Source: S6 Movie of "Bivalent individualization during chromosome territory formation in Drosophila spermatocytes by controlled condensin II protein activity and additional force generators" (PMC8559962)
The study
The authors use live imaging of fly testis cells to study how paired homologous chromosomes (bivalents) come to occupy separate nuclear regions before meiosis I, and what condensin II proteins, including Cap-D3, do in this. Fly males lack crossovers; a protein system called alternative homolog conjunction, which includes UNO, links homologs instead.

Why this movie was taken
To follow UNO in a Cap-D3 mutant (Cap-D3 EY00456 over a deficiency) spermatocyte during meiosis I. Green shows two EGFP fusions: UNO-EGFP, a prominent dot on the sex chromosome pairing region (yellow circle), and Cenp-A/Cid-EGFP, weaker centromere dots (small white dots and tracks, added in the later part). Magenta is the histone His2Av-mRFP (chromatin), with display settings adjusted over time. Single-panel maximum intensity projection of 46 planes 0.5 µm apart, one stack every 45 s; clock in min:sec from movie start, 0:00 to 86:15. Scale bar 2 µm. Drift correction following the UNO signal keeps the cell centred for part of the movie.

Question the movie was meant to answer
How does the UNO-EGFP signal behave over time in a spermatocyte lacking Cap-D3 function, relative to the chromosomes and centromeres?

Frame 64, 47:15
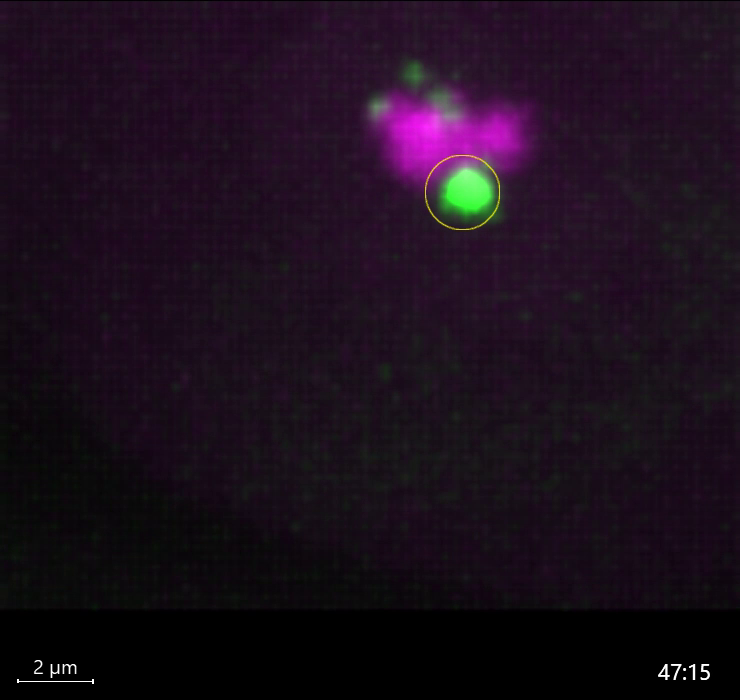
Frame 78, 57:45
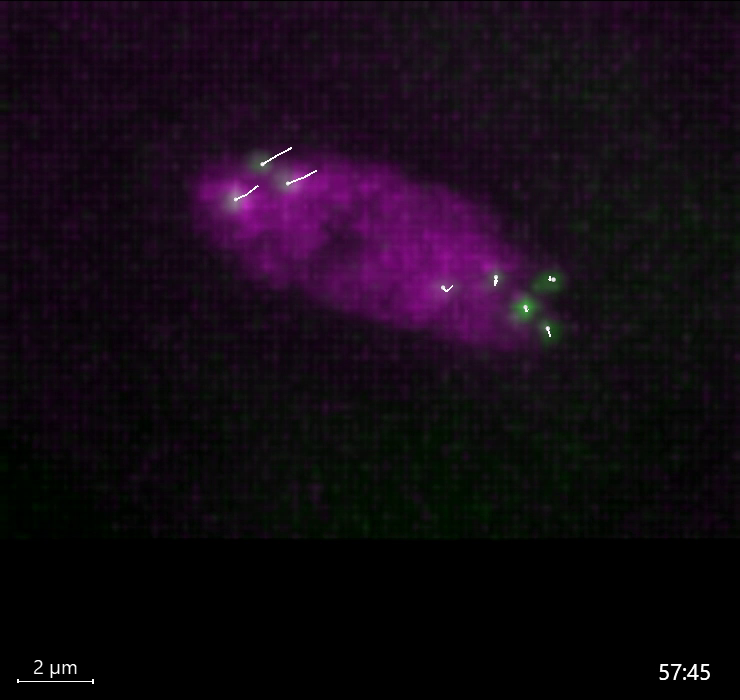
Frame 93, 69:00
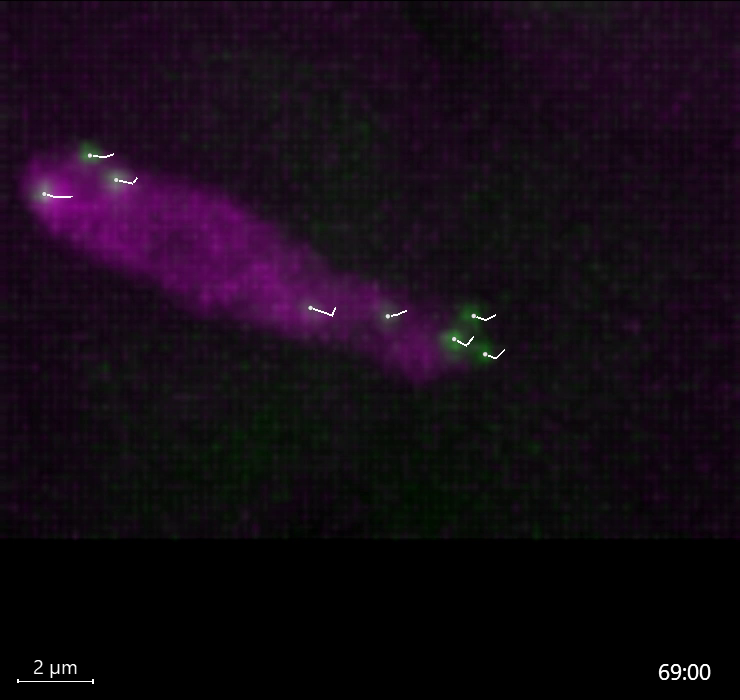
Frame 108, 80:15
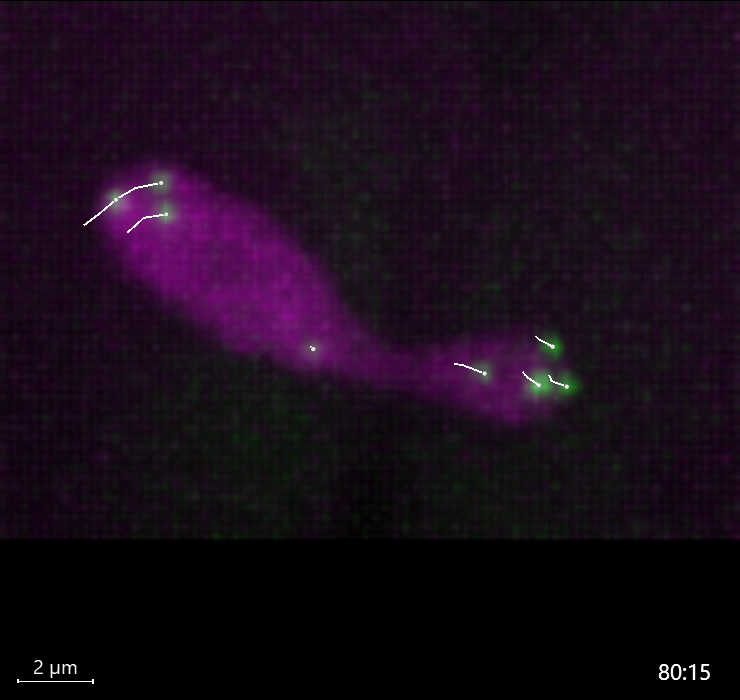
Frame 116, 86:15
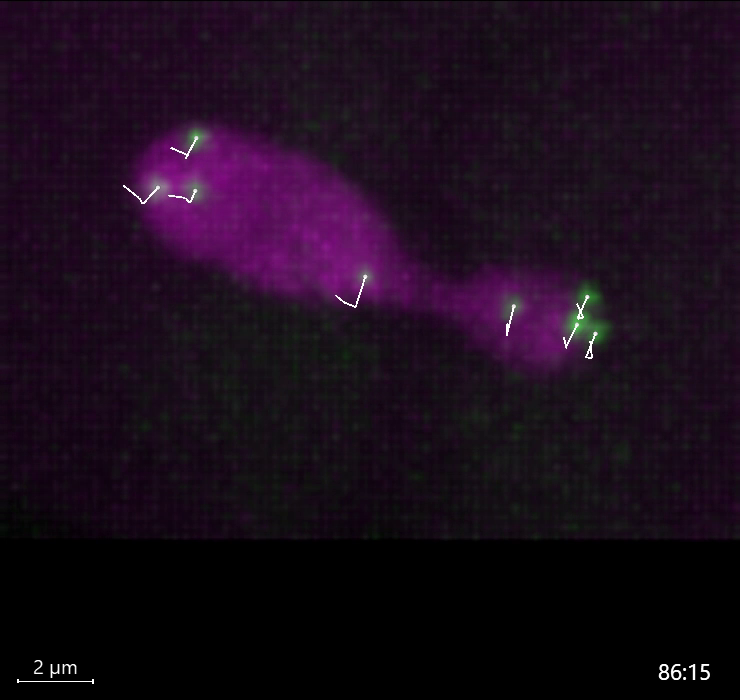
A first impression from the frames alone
Rearmost centromere reverses and then parks near the spindle midpoint. Seen: this centromere first moves with the five, then shortens its distance to the three-centromere group from about 7 to under 6 µm. At 86:15 it lies within about 1 µm of the midpoint between the leading groups. Its segregation is therefore still unresolved, and the 4:4 count depends mainly on where the neck lies. Inference: merotelic attachment, elastic recoil of an entangled arm, or furrow pressure could each produce this.

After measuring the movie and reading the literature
Late centromere slides back as the cell pinches
In one fly sperm-precursor cell lacking a condensin II protein (1 of 5 movies examined), a trailing centromere that had stalled on one side of the division slid back about 1.7 micrometres around the time the cell and its undivided chromatin were being pinched, and ended in the larger chromatin lobe; the cause was not tested.

Untested first: this is one centromere in one cell, in a flat projection, with no label for microtubules or membrane. The movement is measured; its cause is inferred.

In this Cap-D3 mutant spermatocyte the UNO dot disappears around frames 72-74, and eight centromere dots are visible: three left, five right. Two of the five trail. The question was whether the rearmost really reverses.

It does. Its distance from the left group rises from 5.0 to 7.1 µm, holds, then falls to 5.5 µm. Nearly all of the return takes 4.5 minutes (frames 103-109) at about 0.38 µm/min, then the dot stays put. The distance between the leading groups and the position of the neighbouring trailing centromere hardly change, which speaks against rotation. The displacement is about 19 times the jitter.

Two points need adjusting. The centromere was never gaining on the right group; its early travel was elongation plus lag. And it parks near the midpoint of the centromere groups, not at the division plane: a cleft in the cytoplasmic signal, taken as the furrow, lies about 2 µm further right, so the dot ends in the larger lobe. By compartment the cell goes from 3:5 to 4:4, but the bridge is still there at the end.

Timing points to cytokinesis: the return begins about 22 minutes after UNO loss, with chromatin already smooth. Around it the cleft deepens, the neck narrows from 1.9 to 1.0 µm, and the larger lobe shortens and widens. Furrow-linked reshaping is therefore the favoured explanation, at about even odds. Several measurements go against it or weaken it: the lobe shoulder retreats about five frames earlier; frame-to-frame changes are not significantly correlated; chromatin does not follow the centromere, the left share falling both at the centromere and at the neck; and the centromere outruns the cleft. These, and the abrupt start after a plateau, also fit recoil after loss of a link to the right side. Merotelic attachment remains possible.

None of four other movies shows the reversal, but none offers a late bridged cell; the Cap-H2 movie shows a lagging pair that merely stalls.

The paper reports lagging, bridges and rare 4:4 segregation, and Fig 5B shows this cell's end state; no passage found describes the reversal. The kind of event is known: lagging univalents in fly spermatocytes move to one pole during cytokinesis, and furrows squeeze undivided chromatin apart. What remains new is one measured case, in which the segregation count depends on when it is taken.

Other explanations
1. Elastic recoil after loss of a link to the R side, with furrowing only coincident (about 30%). For: abrupt start, fast phase then plateau, M1-M2 gap opens, M1 slips relative to chromatin, M1 outruns the cleft. Against: no broken thread is seen; the R group does not spring back; the bridge persists. It can act together with the main explanation.
2. Merotelic attachment, or active pull by fibres from the L pole (about 15%). For: a lagging centromere in a mutant with poor bi-orientation; merotely was inferred for lagging univalents in PMC5957430. Against: no splitting of the M1 dot seen by eye; movement is late; it stops at mid-axis instead of going on to the pole. Not excluded.
3. Rotation, tilt, drift or tracking swap (about 5%). Against: L-R and M2 stable, dot identity continuous, displacement about 19 times the jitter, the authors' marks agree at f103. True 3D positions are not available; a turn of part of the figure in depth cannot be fully excluded.

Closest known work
Nearest: PMC5957430 (opened by keyword passages): fly spermatocytes; class II univalents that stay in the equatorial region are usually 'transported slowly towards one of the poles during cytokinesis', and cytoplasmic flow from furrow activity is proposed as a possible main driver of poleward movements after Spc105 depletion. Same: late, cytokinesis-timed movement of a lagging centromere. Different: mnm/tef univalents without a bridge. Left as new: only that a centromere first moving with one group goes back toward the other and parks, in a bridged condensin II mutant cell, n = 1.
PMC4847790 (opened by passages): separase depletion; unseparated chromosomes 'squeezed apart by the contractile furrow into two daughter cells or as a single mass into one daughter cell'. Same: furrow on undivided chromatin in male meiosis I. Different: other defect, no tracked centromere in the passages read.
PMC2562520 (opened by passages): fixed Cap-H2 and Cap-D3 anaphase I bridges; no dynamics.
PMC5569077 (opened by passages): neuroblasts clear trailing chromatid arms from the cleavage site by cortical myosin and elongation; mitosis, arms not centromeres.
PMC8218814, PMC7405647 (search abstracts only): elastic tethers between anaphase chromosomes in crane-fly spermatocytes; backward movement after calyculin A in the first.
PMC7101234 (abstract only): lagging X resolved by tug of war in C. elegans males.

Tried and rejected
Rotation or tilt of the whole figure: rejected, L-R and M2 stable. Repeated frames: none, consecutive-frame differences all well above zero in f66-116. Reversal relative to R: rejected, M1 did not gain on R. M1 carried passively by bulk chromatin, or neck simply emptying into the larger lobe: not supported, the red shares on the L side of M1 and of the neck both fall. Frame-level coupling to neck width or shoulder: not significant. The first neck finder picked the end of the chromatin before about f97, so those values were discarded; its cleft finder was at the search limits in most frames before f97 and those values were discarded too. In f112-116 the overlay lines degrade some L and RC positions. Repeat in S4: not found. Not run: 3D tracking, microtubule imaging, laser cutting; none is possible from this file.

